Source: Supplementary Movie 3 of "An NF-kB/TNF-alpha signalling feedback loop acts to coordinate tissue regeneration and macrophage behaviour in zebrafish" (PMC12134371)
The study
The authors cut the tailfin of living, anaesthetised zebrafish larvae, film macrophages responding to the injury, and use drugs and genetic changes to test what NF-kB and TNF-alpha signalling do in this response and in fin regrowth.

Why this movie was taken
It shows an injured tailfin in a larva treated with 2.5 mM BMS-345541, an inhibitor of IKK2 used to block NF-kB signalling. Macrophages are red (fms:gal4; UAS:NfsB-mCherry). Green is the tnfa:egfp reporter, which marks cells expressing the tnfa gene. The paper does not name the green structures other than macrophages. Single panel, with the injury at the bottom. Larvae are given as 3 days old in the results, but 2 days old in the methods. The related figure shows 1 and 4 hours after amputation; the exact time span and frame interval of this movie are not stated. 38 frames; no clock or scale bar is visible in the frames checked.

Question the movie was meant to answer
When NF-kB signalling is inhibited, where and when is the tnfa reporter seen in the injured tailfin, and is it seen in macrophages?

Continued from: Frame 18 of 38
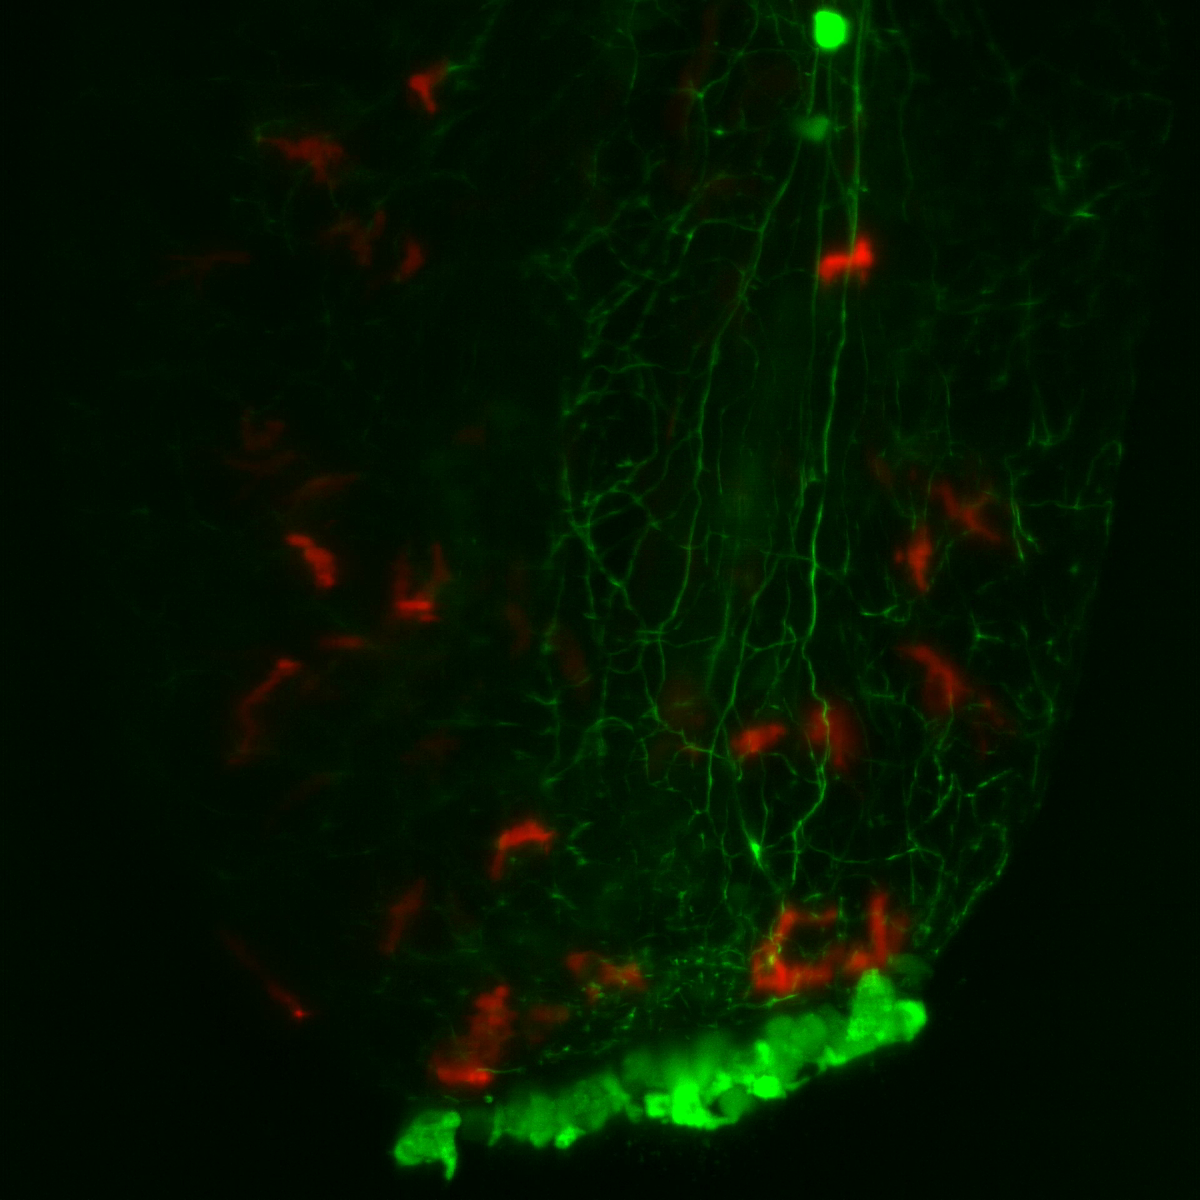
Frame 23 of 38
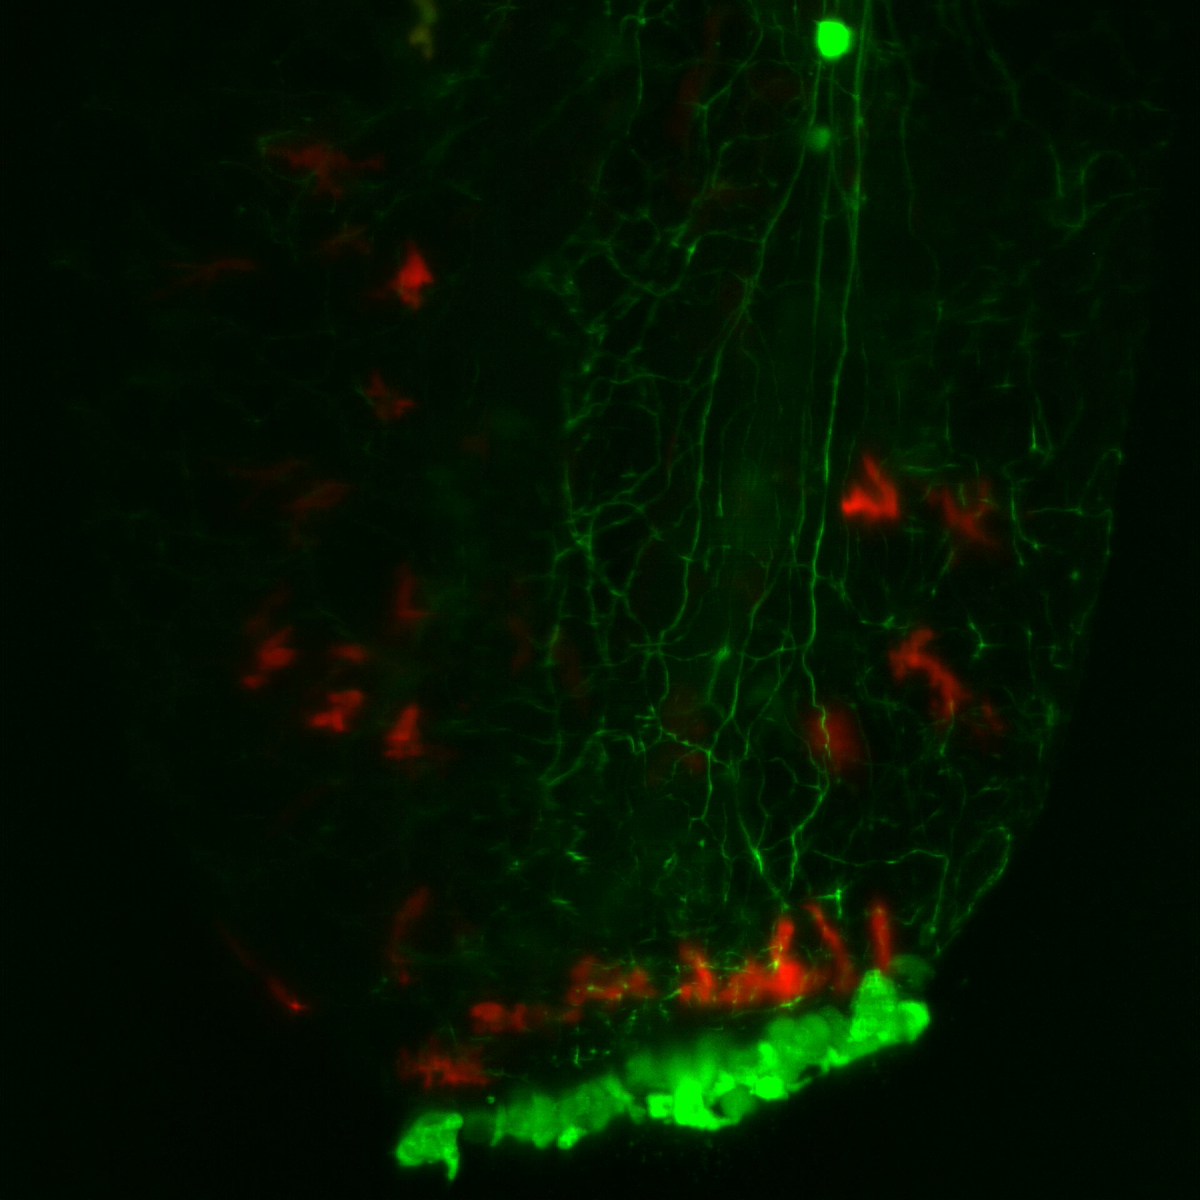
The macrophages now assemble into a nearly continuous band just inside the cut edge, so with IKK2 inhibited they can still complete the journey and gather. The midline traveller's sideways turn was only a brief detour: it resumes its course, passes the fibre node and joins the wound group. The branched macrophage across the fin also merges into the band, while another descends along the midline fibres and crosses to their far side. The ring closes its gap, then the cluster sends processes back up the fin, perhaps probing the nerve endings or incoming cells.

Fewer free beads and side branches remain near the stump, while specks overlie the macrophages. This fits clearance of nerve debris, but axon pruning, masking or a focus change could look similar. The band still lacks cell-wide tnfa reporter.

Far from the wound, a newly visible object carries both signals. It could be a tnfa-expressing macrophage or an autofluorescent pigment cell; following its movement could help distinguish them.

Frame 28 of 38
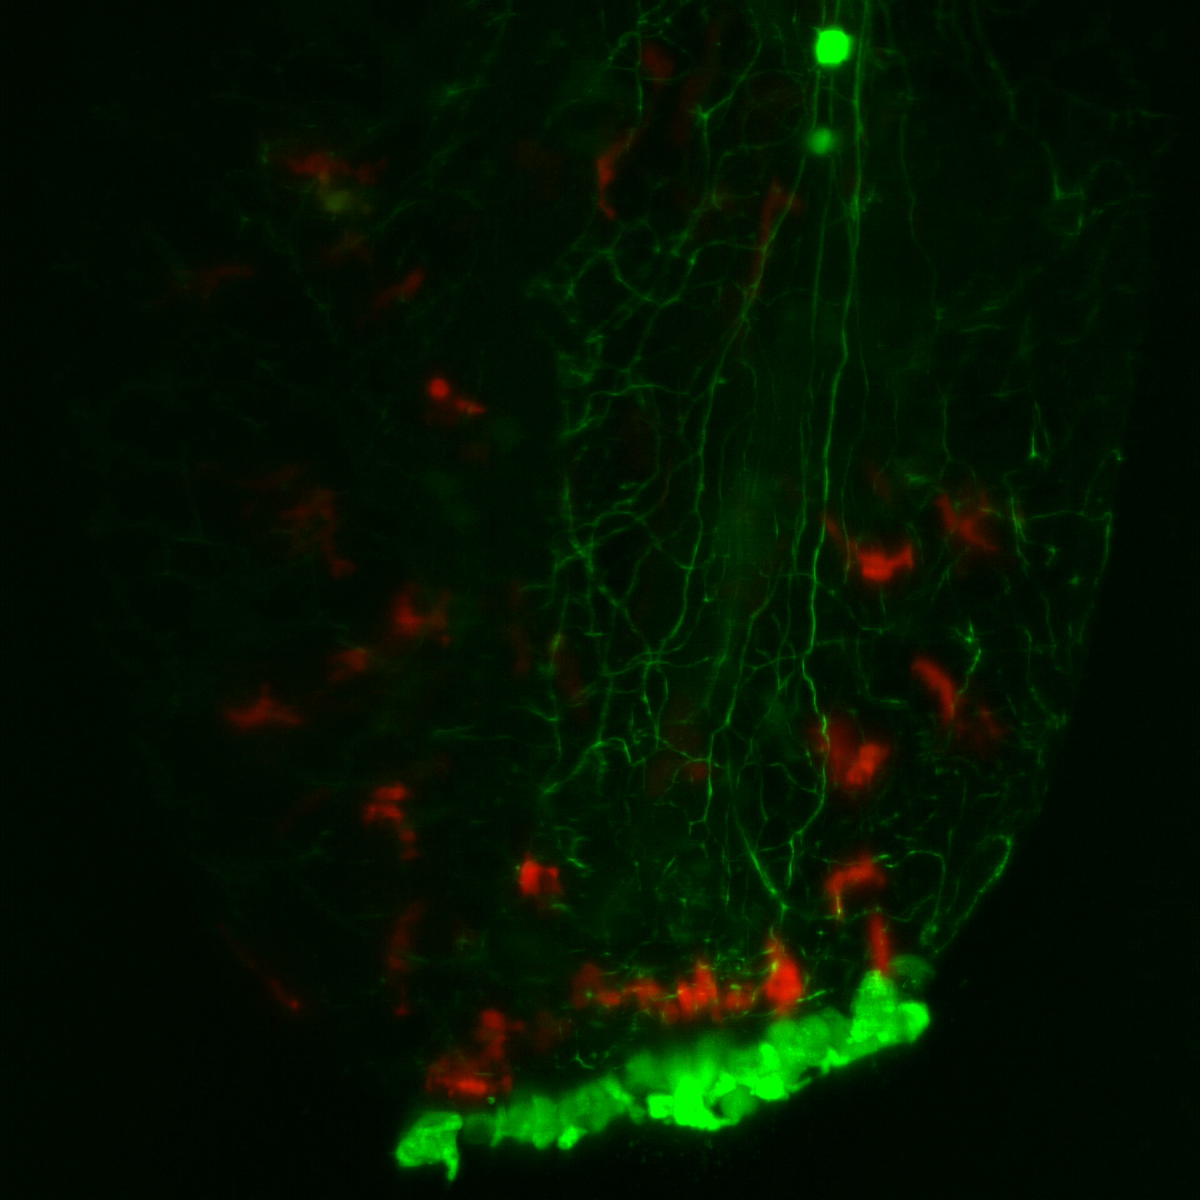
The macrophage response now reshuffles as well as grows, so under IKK2 inhibition cells still arrive but do not all stay at the cut. Across the fin, two macrophages move distally and inward in file, a third advances far behind them, and new ones appear beside the proximal midline fibres. Near the opposite margin, a stretched macrophage resolves into two, one moving to a neighbour on a fibre; separation of overlapping cells is likelier than division. At the stump the band opens gaps, and one macrophage backs away from it, probably searching locally.

The retreating cell has a reporter-positive streak where a fibre branch already lay, favouring overlap or nerve contact over tnfa expression. A curled tuft of fibre farther up straightens with no sharply focused macrophage on it, so some remodelling may not need them.

The faint dual-signal object travels distally, then stops beside a macrophage. That makes a stationary pigment cell unlikely and a tnfa-expressing macrophage possible, though a motile autofluorescent cell still fits.

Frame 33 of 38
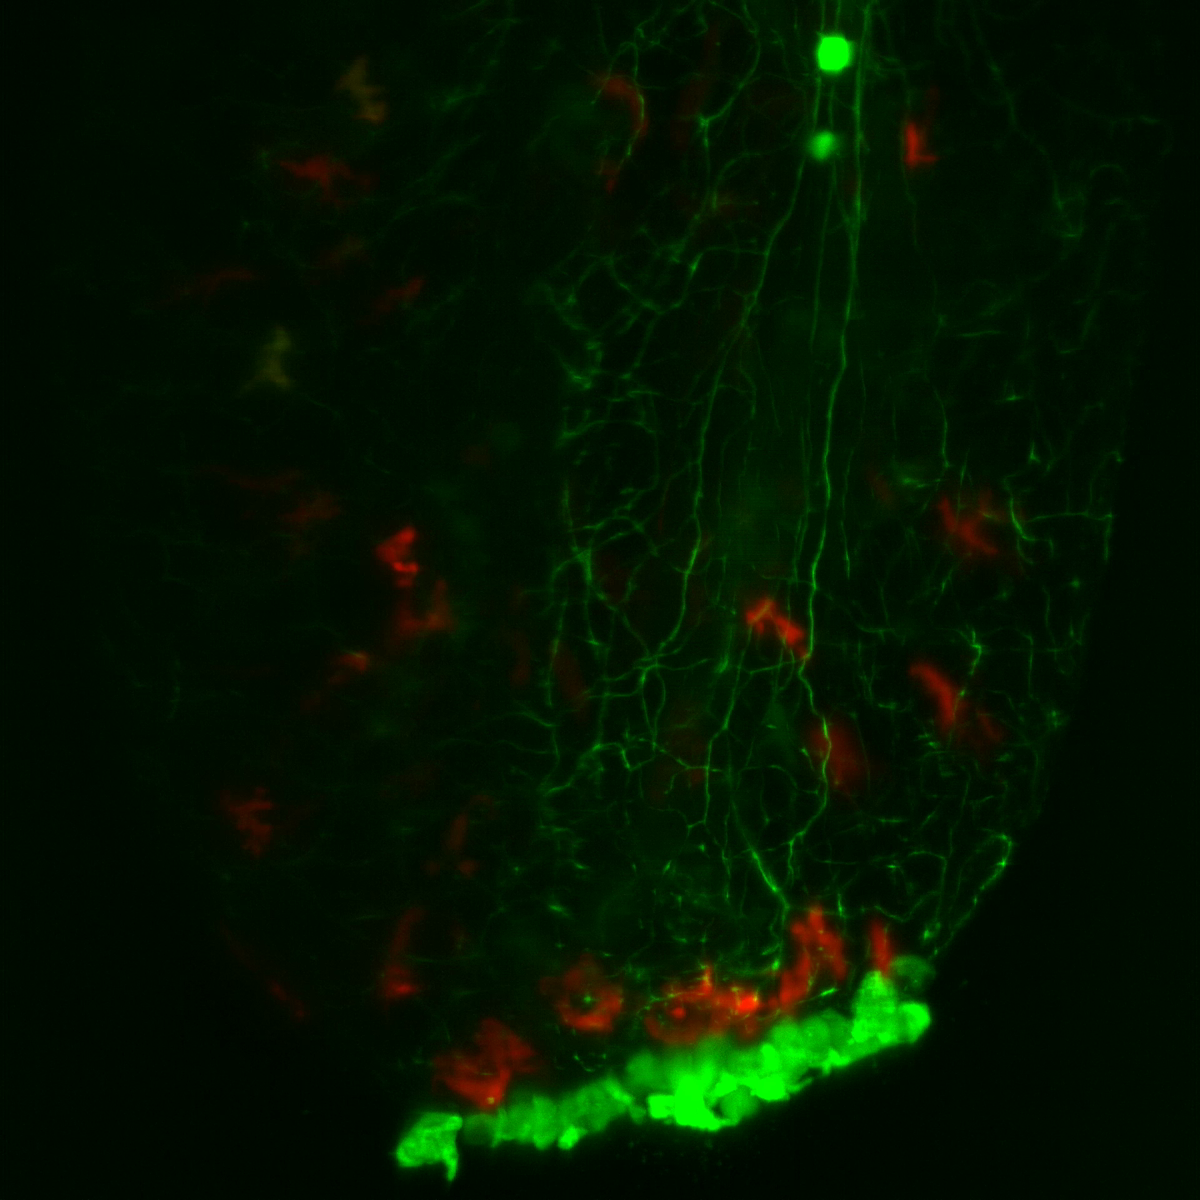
Recruitment still feeds the wound with IKK2 inhibited: the macrophage that had backed away returns to the cut, so its retreat was a brief search. One from across the fin joins the band. Beside the distal fibre, overlapping cells separate: one stretches distally and reaches the band, while its dimmer partner stays. Another crosses the midline fibre and leaves the bright line behind, again showing overlap rather than macrophage tnfa expression.

At the cut, macrophages spread and round up. One forms a ring around a reporter-positive speck, perhaps engulfing nerve debris, but a fixed speck near the clumps stays put as a macrophage spreads over it, so enclosure alone does not prove uptake. The band lacks a clear whole-cell reporter glow.

Farther up, the dual-signal cell elongates and crawls distally, and a second appears behind it. Both signals fill these motile cells, excluding fibre overlap. Their balance differs: the leading cell carries roughly equal signals, the follower only about half as much reporter as mCherry. Such variation fits macrophages expressing tnfa to different degrees, and similar dual-signal cells crawl through the study's untreated fin. Their weak mCherry still leaves motile autofluorescent cells possible.

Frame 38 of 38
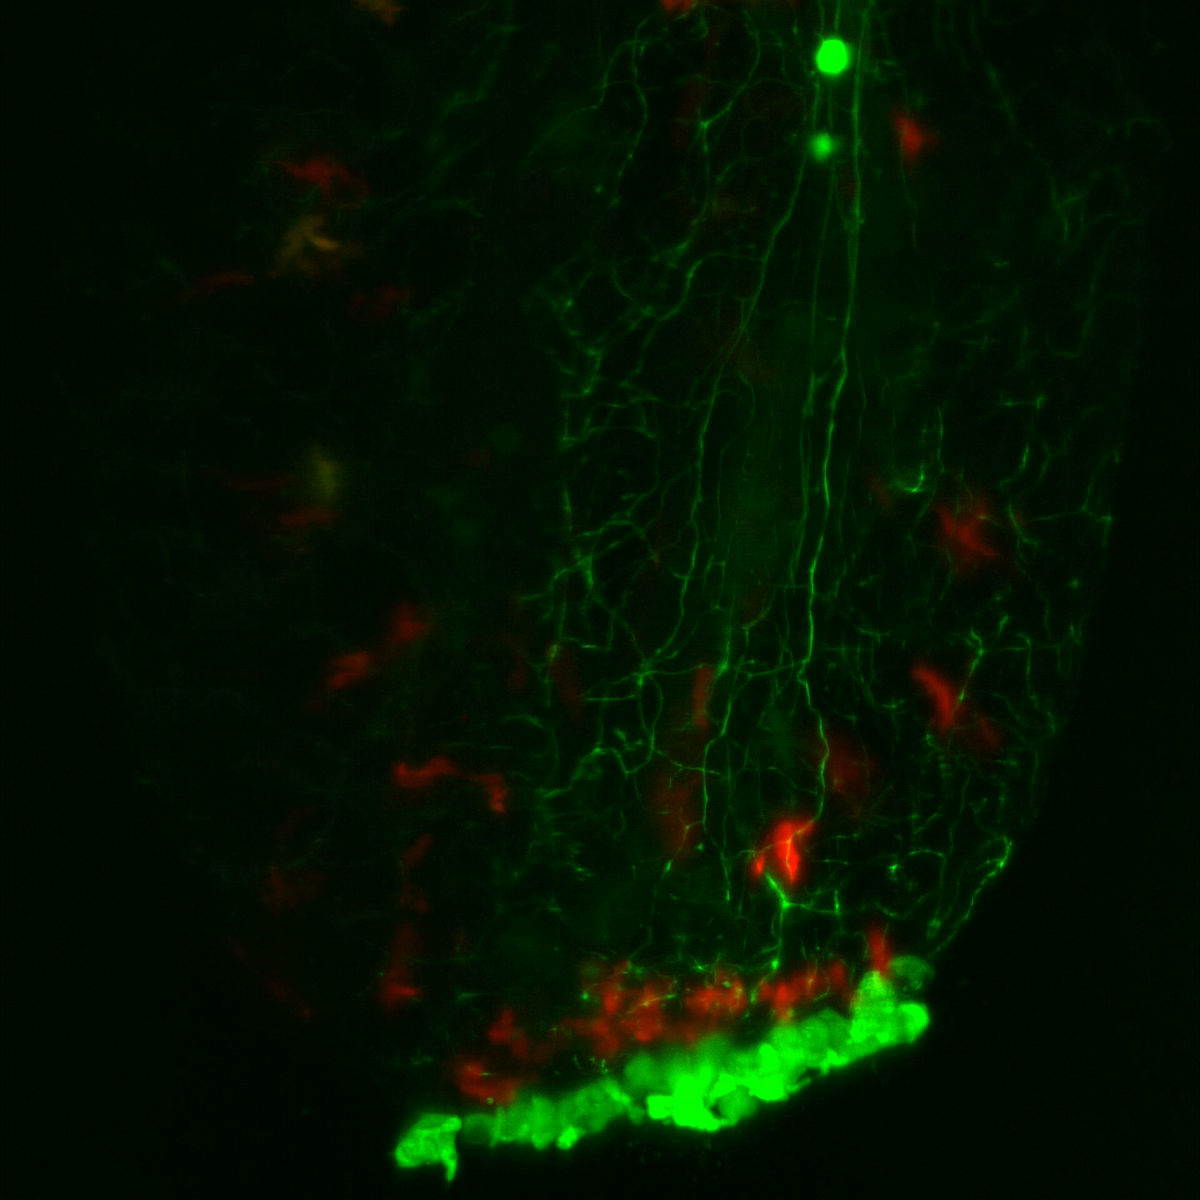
Macrophages keep feeding the wound under IKK2 inhibition, with the midline arrival now crawling almost to the fibre node. It alternately stretches along the fibre and shortens, which fits pulling itself along a nerve track, though a shared route is also possible. From across the fin, another macrophage extends distally and inward with others behind it. Recruitment remains selective: one proximal macrophage near the midline moves away from the wound and out of view.

At the cut, macrophages repack into a closer row. The ringed cell loses its shape while its central speck stays in place, weakening my earlier idea that it was engulfing nerve debris.

The two dual-signal cells crawl distally, each passing or reaching reporter-negative macrophages, and a third enters proximally behind them. They are probably tnfa-expressing macrophages that begin far from the wound, but autofluorescence is not excluded. The wound-side macrophages end without a clear cell-wide reporter, although the rim beside them is now very bright and nearly steady. In the study's untreated fin, macrophages crowding the cut become clearly reporter-positive, so the contrast fits recruitment without tnfa activation when IKK2 is blocked, though it rests on one fin of each kind.

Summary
Damage cues draw macrophages through the larval fin toward the amputation, normally alongside inflammatory programmes that NF-kB helps drive. Here IKK2 is inhibited, yet recruitment proceeds. At frame 1 macrophages are scattered, with only about 4% of their labelled area near the cut. By frame 8 small groups reach the stump, by frame 18 they contact each other closely, and from frame 23 about half the labelled area lies in a band just inside the cut edge. Arrivals continue to frame 38, with pauses, detours and brief retreats. The fibres, probably sensory axons, keep their reporter but dim by a fifth to a third, while the beaded fragments near the wound thin out and several branches converge on a node. Fin tissue slides distally, fastest early on, but the rim hardly moves, so tissue packs up against it. Relaxation after wound contraction or epidermal movement could do this; in lacerated larval fins, tissue moves mainly toward the wound (PMC7721437). The cut-edge reporter signal rises steadily from frame 1, nearly fourfold by frame 38, levelling off late. The frame interval is unstated, so I cannot give these times in hours.

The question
The movie largely answers. The tnfa reporter is present from frame 1 in branching fibres and cut-edge clumps, and the cut-edge signal climbs throughout while the fibres dim, so this is not a change in imaging brightness. It could be tnfa expression resistant to the inhibitor, GFP accumulating from earlier transcription, or autofluorescence of dying cells. Wound-side macrophages show no clear cell-wide reporter, even as a band in frames 23 to 38; specks and streaks on them fit overlapping fibres. The exceptions are far from the wound: dual-signal cells seen from frame 23, two by frame 30 and a third at frame 38. They show that a cell-filling reporter is detectable here. In the study's untreated fin, the fibres and a brightening cut edge are also present, but many macrophages become reporter-positive, including those crowding the cut from about 50 minutes of filming. The contrast supports NF-kB being needed for tnfa activation in wound macrophages. It compares one fin of each kind, with unmatched times and display settings, and weak expression could be missed.

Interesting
1. Cut-edge cells brighten while macrophages gather beside them, mostly without entering the rim. The untreated rim brightens too, so the inhibitor is not needed to produce it. Surface cells may express tnfa independently of IKK2, or be dying behind a barrier. The brightening is clear, its cause is not. Test with tnfa in situ hybridisation, epidermal and death markers, and reporter-negative siblings.

2. Beaded fragments near the cut decline after frame 15, as macrophages gather, and branches converge on a node. This could be debris clearance, axon pruning and bundling, or tissue packing toward the rim; I am moderately sure of the change, but masking and fibre dimming contribute. Test with a sensory-axon marker, volumetric imaging, and macrophage ablation using NfsB and metronidazole. In another tnfa reporter line, intact fins show no GFP (PMC4521581), so the fibre signal may be particular to this line rather than a sign of tnfa in nerves.

3. Weakly mCherry-positive, reporter-bright cells crawl far from the wound, with reporter-to-mCherry ratios differing about twofold. They may be macrophages that escape the inhibitor or switched on tnfa before it acted, or autofluorescent migratory cells; xanthophores autofluoresce in such larvae (PMC4521581). Motility is clear, identity uncertain. Test with spectral imaging, a second macrophage marker, and uninjured treated larvae.

